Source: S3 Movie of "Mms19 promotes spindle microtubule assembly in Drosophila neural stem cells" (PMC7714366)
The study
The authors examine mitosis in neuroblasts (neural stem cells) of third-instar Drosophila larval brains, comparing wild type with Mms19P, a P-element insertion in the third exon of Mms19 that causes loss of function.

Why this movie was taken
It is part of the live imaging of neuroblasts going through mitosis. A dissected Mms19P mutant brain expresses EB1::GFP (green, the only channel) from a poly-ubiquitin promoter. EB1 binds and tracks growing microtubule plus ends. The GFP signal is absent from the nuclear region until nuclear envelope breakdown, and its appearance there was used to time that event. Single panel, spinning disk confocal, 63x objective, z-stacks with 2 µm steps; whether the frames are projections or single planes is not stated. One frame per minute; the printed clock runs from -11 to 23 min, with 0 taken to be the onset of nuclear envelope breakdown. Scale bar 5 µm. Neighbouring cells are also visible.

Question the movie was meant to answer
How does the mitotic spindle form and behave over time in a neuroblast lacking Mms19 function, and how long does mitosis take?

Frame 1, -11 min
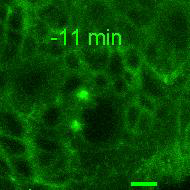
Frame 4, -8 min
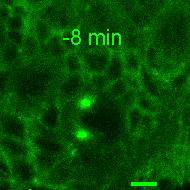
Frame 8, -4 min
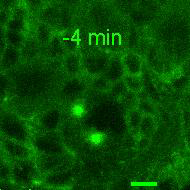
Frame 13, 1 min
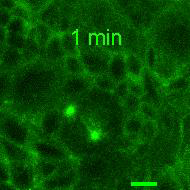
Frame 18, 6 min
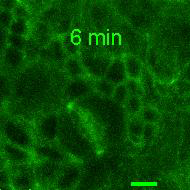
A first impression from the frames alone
The centrosome that is stronger at the start seems to end in the smaller daughter, the reverse of normal neuroblast inheritance. Frames: at -11 to -10 min one centrosome is clearly larger and brighter in EB1, and it stays slightly larger at about -7 to -5 min. The two stay about 6 µm apart and each moves only a little per minute, so identity can be followed. The initially stronger one joins the spindle late, becomes the far-travelling pole and fades by 23 min. The initially weaker one sends the first plume, moves little in anaphase and keeps the bright focus in the probable larger daughter. Established knowledge: in fly neuroblasts the centrosome that stays active through interphase is normally kept by the neuroblast, and the late-maturing one goes to the ganglion mother cell. Inference: if early EB1 strength marks the interphase-active centrosome, inheritance is inverted here. The notes called aster asymmetry preserved without linking it to this starting order. Caveats: both centrosomes already nucleate at -11 min, the early difference could be focus, and daughter size is inferred from EB1-rich neighbours.

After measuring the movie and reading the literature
Movie cannot show swapped centrosome inheritance
In one mutant fly neural stem cell the centrosome that is modestly stronger when filming starts ends in the smaller daughter, but the lead is small and soon lost, a second mutant cell shows the normal order, and nothing in the movie marks which centrosome is older.

Three tests this claim needs cannot be run: a centriole-age marker, interphase imaging, and a wild-type movie reaching back to -11 min. The claim is that the centrosome which begins stronger in EB1 ends in the smaller daughter, the reverse of the fly neuroblast rule.

What is seen, in one cell: the two centrosomes stay about 6 µm or more apart and can be followed. The upper-left one (A) becomes the far-travelling, fading pole. The lower one (B) sends the first plume and keeps the brighter late focus. A does lead at the start, by 15-27% at -11 min. Measured narrowly the lead is gone by -10 or -9 min; measured over the whole aster, or as half-maximum area, it lasts to about -6 min. By -5 min B is ahead.

This is not simply a bad first frame. The wide-radius ratio declines gradually, neighbouring tissue shows no focus jump, and B grows faster than A from -11 to -9 min. Those results count for the first reader. Clipping may also hide part of A's lead.

Against the reading, B already has about 80% or more of A's signal in the first frame, so the order of maturation was missed. In mutant S8, the only other movie covering this window, the small early lead belongs to the neuroblast-fated centrosome. In the wild-type cell the GMC-fated centrosome is the brighter at -1 and 0 min, so brightness near breakdown is a poor marker; but that movie does not test -11 min and is no decisive control.

The daughters are identified mainly by the authors' outlines. My own midzone measurement lies nearer B and is ambiguous.

The source paper already describes this cell. S5B Fig matches five movie frames, arrows A as delayed and places it in the small daughter. The authors call A the mother centrosome destined for the GMC and so imply normal inheritance, also without an age marker.

Published work shows the needed test. With interphase imaging, 96.7% of 30 control divisions were correct, while raised Spd2 could send the first-matured centrosome to the GMC. Inversion would thus be a new case of a known kind.

Verdict: the fates are visible and already reported. Inversion is possible but not shown; normal inheritance is likelier. Nothing here extends beyond this one cell. Centrobin imaging from interphase would settle it.

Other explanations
1. True inversion (the earlier-maturing daughter centrosome goes to the GMC). For: A larger until about -6 min while B catches up; such events occur when Spd2 is raised. Against: the other mutant cell shows the normal order; A then nucleates late; controls mis-segregate about 1 in 30; no age marker. About 0.10.
2. Daughters wrongly assigned, so that A is in the neuroblast. For: midzone nearer B. Against: broad cell body on B's side, authors' outlines. About 0.08.
3. Spindle or polarity rotation puts the normally retained centrosome at the basal side. For: 18% of fixed mutant spindles (12 of 65) are off by more than 10° against 7% in wild type. Against: A stays upper-left throughout; no pole exchange. No polarity marker here. About 0.07.

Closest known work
Nearest: PMC10074082 (opened, passages). Same kind of event: the first-matured centrosome can be segregated to the GMC when Spd2 is raised, scored live. Differs: another genotype, interphase imaging with a centriole marker, counted divisions (control 96.7% correct, n = 30). What would be left as new is only the same event in Mms19P, which is not shown here.
PMC7714366 (source, opened): same cell, delayed centrosome goes to the GMC; read as normal.
PMC7433902 (opened, passages): the normal rule, daughter centrosome kept by the neuroblast, basal one matures in prophase; not Mms19.
Searches 16, 17, 24, 25, 29, 30 returned no paper on centrosome inheritance in Mms19 mutants.

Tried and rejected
Peak intensity: rejected, display clipping. One-frame glitch: partly rejected, holds only at small radii. Whole-field focus jump at frames 1-2: not found; this check was not validated on a known jump. Identity swap: rejected. Midzone position as daughter-size test: ambiguous and against the outlines. Wild-type S1 as a decisive control: withdrawn, it starts at -1 min. S2 starts at 0 min and tracking lost the poles late; S1 and S8 ratios after spindle formation are noisy and unused. S8's lead is itself close to scatter.

